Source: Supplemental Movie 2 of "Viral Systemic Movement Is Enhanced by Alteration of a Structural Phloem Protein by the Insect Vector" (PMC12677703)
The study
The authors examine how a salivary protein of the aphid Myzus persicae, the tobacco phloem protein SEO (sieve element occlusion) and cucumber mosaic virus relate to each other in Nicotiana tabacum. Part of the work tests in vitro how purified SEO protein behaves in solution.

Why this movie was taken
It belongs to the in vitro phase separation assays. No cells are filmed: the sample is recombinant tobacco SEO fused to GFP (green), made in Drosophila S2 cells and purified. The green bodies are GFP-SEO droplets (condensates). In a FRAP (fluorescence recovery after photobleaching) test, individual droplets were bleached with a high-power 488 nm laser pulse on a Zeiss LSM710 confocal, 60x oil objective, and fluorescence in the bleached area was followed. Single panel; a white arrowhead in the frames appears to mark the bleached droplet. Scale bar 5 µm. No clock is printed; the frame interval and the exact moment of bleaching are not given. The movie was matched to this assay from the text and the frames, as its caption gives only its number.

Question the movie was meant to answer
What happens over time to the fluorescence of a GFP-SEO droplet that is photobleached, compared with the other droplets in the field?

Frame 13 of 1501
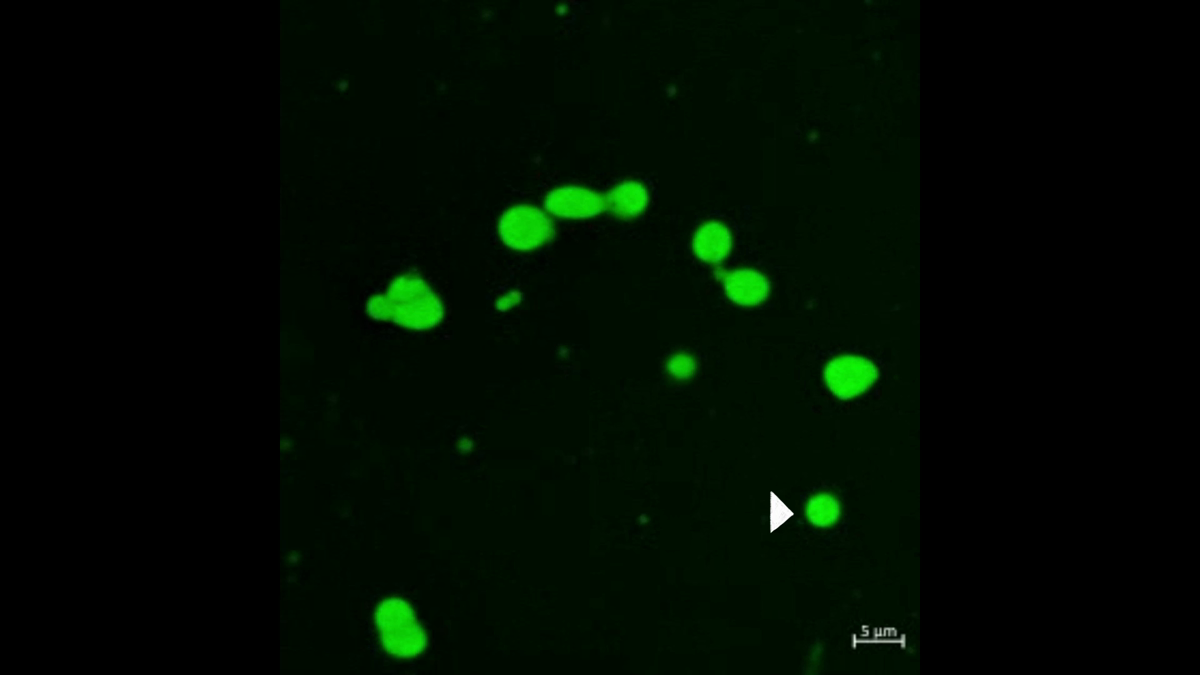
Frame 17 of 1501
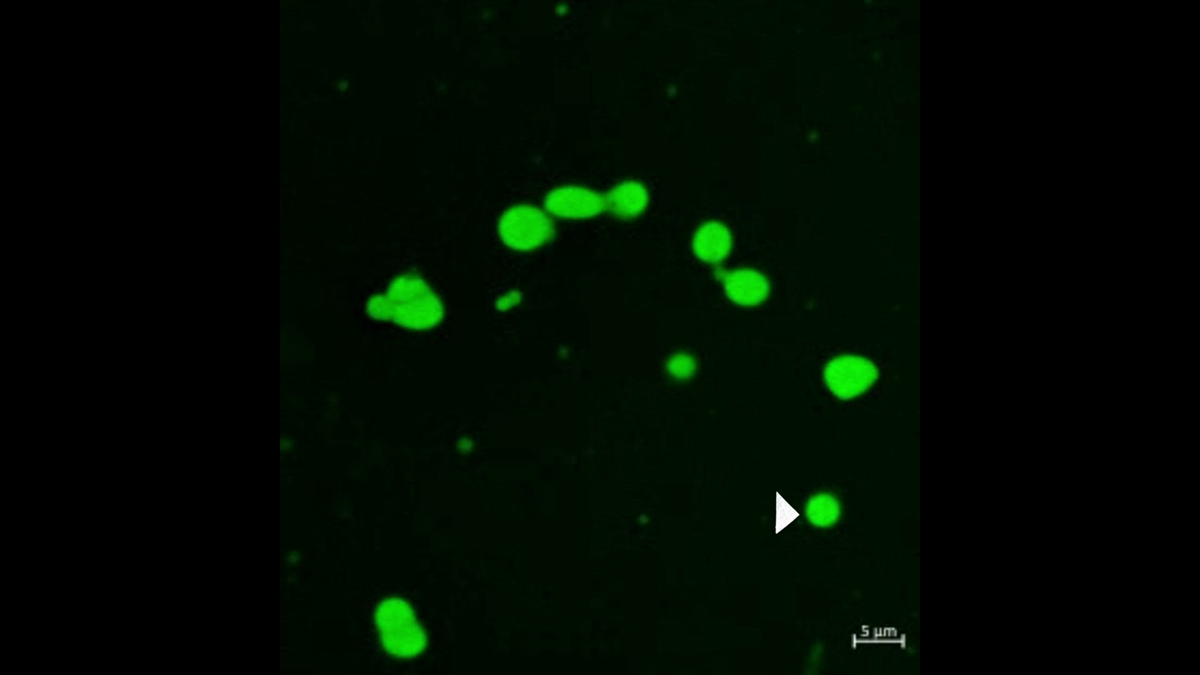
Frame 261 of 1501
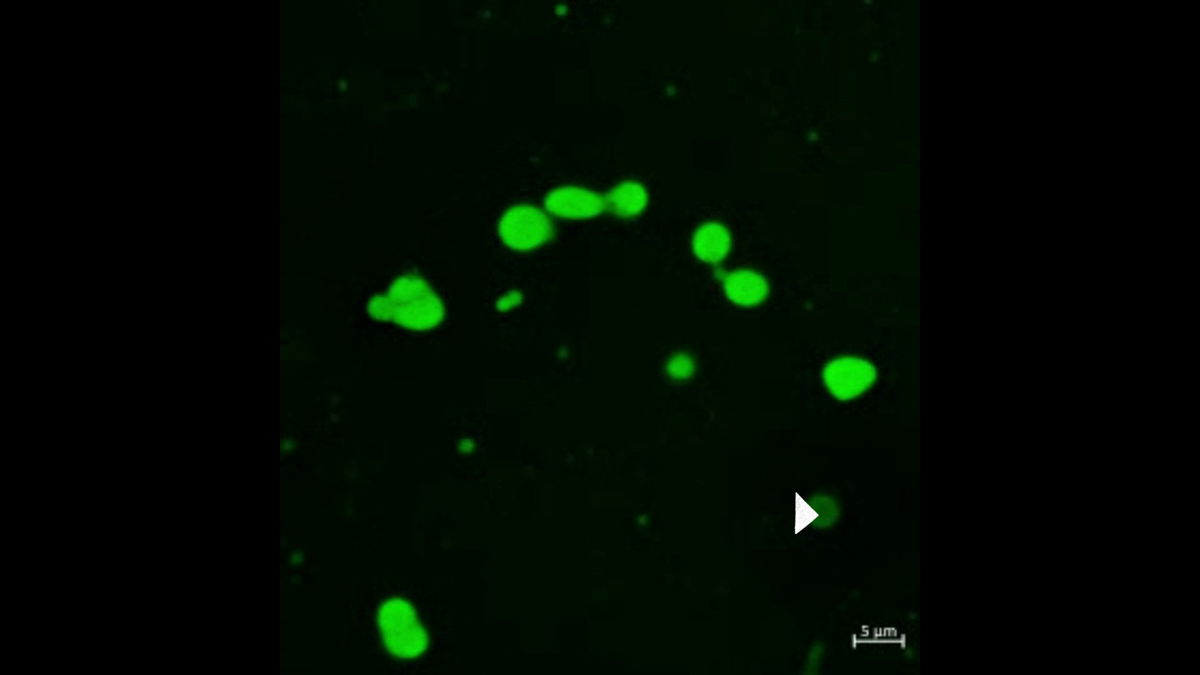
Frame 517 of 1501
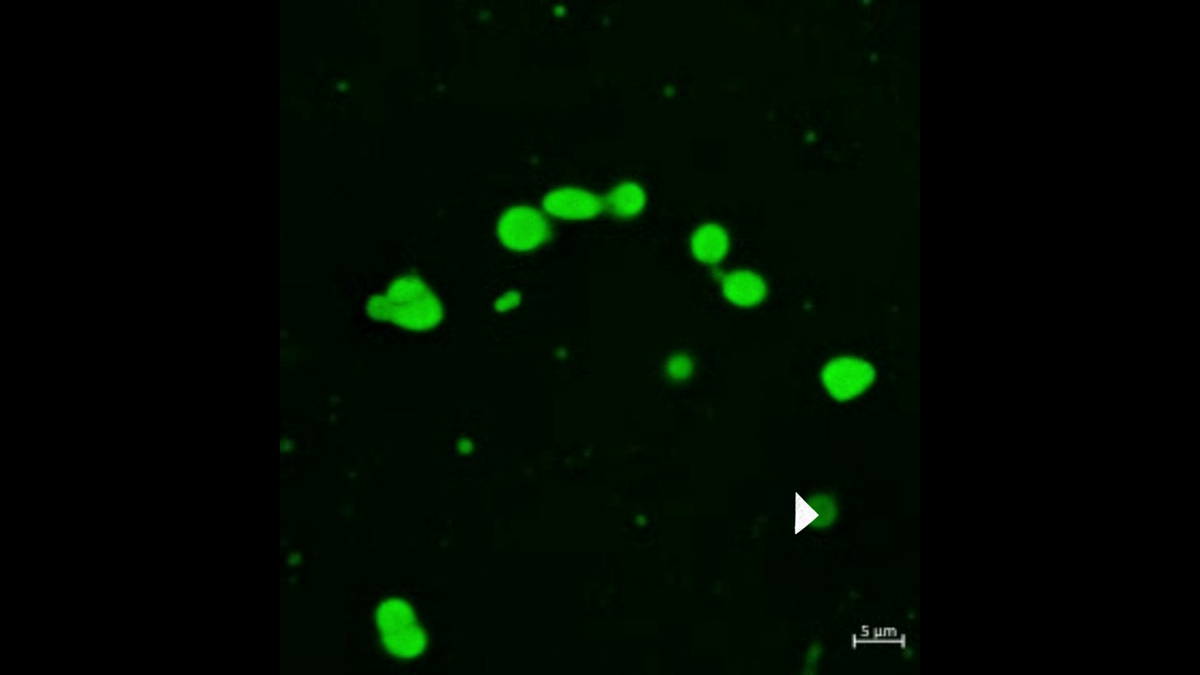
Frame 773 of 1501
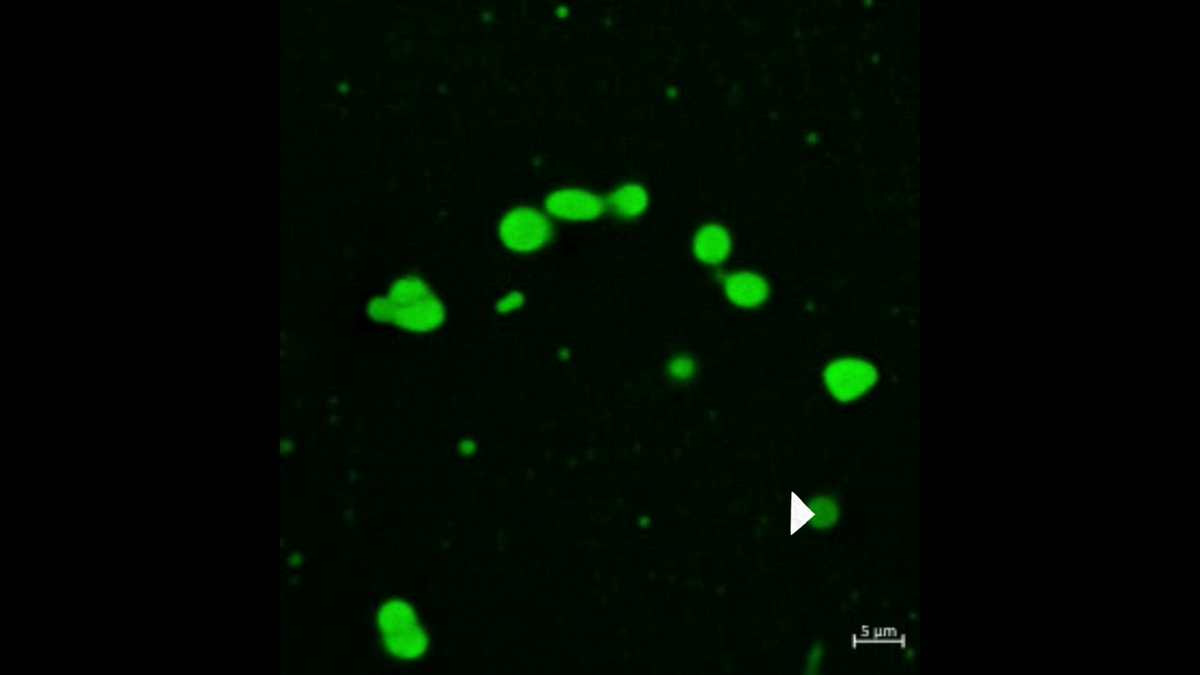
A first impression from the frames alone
The bleached droplet refills as a ring that closes inward after an evenly dark start. Seen: frame 43 is almost evenly dark, frames 86-129 show a bright rim around a darker centre, frames 257-300 still show a faint dim core, and by frame 773 the droplet is even. My notes put the centre about 20% dimmer near frames 100-150 and about 10% dimmer at frame 261. Inference: unbleached SEO-GFP enters through the surface and mixes slowly inward, so slow internal transport probably takes a sizeable part of the recovery. GFP returning from a dark state should brighten the droplet evenly and so explains the ring poorly. A gelled core with a looser shell, or fresh protein first adding as a surface layer, would also give a ring. The closing ring carries more information on SEO dynamics than a single recovery curve.

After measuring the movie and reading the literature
Bleached SEO droplet refills from its rim inward
In the one droplet of a plant phloem protein that was bleached in this movie, the glow came back first as a rim and then filled inward, which suggests that slow mixing inside the droplet, and not only exchange with the solution, shapes the recovery.

A droplet of purified GFP-SEO is bleached whole and its light returns. Does it brighten evenly or fill from outside? The movie has one bleached droplet, so everything here is 1 of 1, and the decisive tests of mechanism (half-bleach, several diameters, raw 3D data) cannot be run.

What is seen is filling from outside. The bleach falls between frames 28 and 31. The droplet is dim and roughly flat for about 5 s; then a rim appears, and at frames 76-150 the centre is about 20% dimmer than the rim relative to its pre-bleach shape. After drift correction the ratio falls to 0.76, while seven unbleached bodies stay at 0.99-1.04; the rim is brighter in 8 of 8 directions in all six arrow-free frames tested from 79 to 190. The ring survives any reasonable display gamma, though its depth does not.

Two parts of the first reader's account need narrowing. The early evenness rests on 9-24 grey levels, compressed and lopsided. And the droplet looks even by about frame 780, but the controls' ratio rises too; against them the core still lags by about 4%, so complete closing is not shown.

A centre-deep bleach is unlikely, since the ring grows after a flat start. Surface accretion is unlikely, since the core fills and the droplet does not end larger. A fully fixed core is ruled out; a slower or slightly immobile core is not.

As to cause, untested directly, entry through the surface with slow internal diffusion fits better than even filling or an instantly refilled surface. Taking the measured light near the edge as boundary gives D of 0.020-0.032 um2/s, assuming 1 s per image and linear display. Internal mixing then takes about 14-17 s and entry 24-33 s. Against this, the plain model predicts a ring at once, and adding an even component fits as well with D of 0.006-0.017. So internal transport probably matters, but its share is soft. Dark-state return fails for the ring yet may explain the start. Interface resistance cannot be separated from depleted solution.

The source paper plots a whole-spot curve and images at 0, 5 and 250 s, and reads rapid exchange; Figures 6, 7 and S9 show no FRAP. Hubatsch et al. established inward filling of fully bleached condensates, with similar D. What is new is only the protein, in one droplet: a modest caution that the curve may mix exchange with internal transport.

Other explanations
1. Bleach deeper at the centre. Against: profiles at frames 31-61 are flat or centre-bright, and the rim-core gap grows from about 0-1 to about 10 grey levels afterwards. Limited by low signal. About 4%.

2. GFP returning from a dark state for the whole recovery. It would be even; a ring is seen and the even model fits worse. Rejected as sole cause. As a minor early part about 0.55: the core rises from 9 to 24 grey levels (about 6% of pre-bleach) within about 5 s, then nearly stalls (24 to 33 over frames 61-100). GFP photoswitching is a known FRAP artefact; a fast uniform rise of unknown cause, typically under 5%, is described for other droplets. Codec lag would look similar.

3. Denser or gelled core with a looser shell. A fully fixed core is ruled out, since the core returns to about half its original light. A slower core, or one with a small fixed fraction, is not: relative to controls the core stays about 3-6% low late on. About 13%; overlaps with slow inward transport.

4. Fresh protein laid on as a surface layer. Against: the core fills, and half-maximum area ends smaller (836 px before, 760 at frame 1357; the early rise to 939 is expected of a rim-lit disc). About 3%.

5. Compression, arrowhead or display. Against: 8 of 8 sectors in six arrow-free frames, 0 of 7 controls, and the ring survives gamma 0.45-2.2. About 3%.

6. Slow supply from the solution. Explains slow entry, not the ring. A dark halo 3-6 um out stays at 0.00-0.15 of pre-bleach to about frame 100 and is only about half restored at frame 400, but it is 0-8 grey levels with codec steps. Interface resistance and depleted supply cannot be separated.

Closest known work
NEAREST: PMC8580480 (Hubatsch 2021, eLife; opened passages). Whole PGL-3 and coacervate droplets are bleached; radial profiles refill from the edge and yield D_in (PGL-3 0.009-0.070 um2/s); an early uniform rise of unknown cause is noted. Same: geometry, inward filling, possible early even phase, D of the same order. Left as new: only that a SEO phloem protein droplet does it, in one droplet.

PMC11424094 (eLife 2024; opened passages): theory; progressive inward filling when supply or dense-phase mixing dominates, uniform recovery when the interface dominates (LAF-1). No SEO.

PMC13645380 (PRX Life; opened passages): simulated FRAP radial profiles for each limiting process. No SEO.

PMC4169462 (opened passages): GFP photoswitching gives a false fast FRAP component.

PMC12256297 (PARCL phloem condensates; title and opening only): not opened, so I cannot say whether it has radial FRAP.

Searches for SEO or P-protein condensate FRAP found only the source paper.

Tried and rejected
Even (fast-mixing) and instant-surface models: both fit worse. Fixed-mask controls and fixed-centre sectors: replaced by drift-corrected ones, which confirmed the ring but also showed a slow rise in controls, so I withdrew the claim that core and rim end strictly equal. Reading the dark halo as solution diffusion: rejected because of values near zero and stepwise codec updates. Scaling with diameter: impossible with one bleached droplet. First fit from frame 70 gave D 0.018; other windows, pixel size and axial blur gave 0.018-0.021 for the same model.

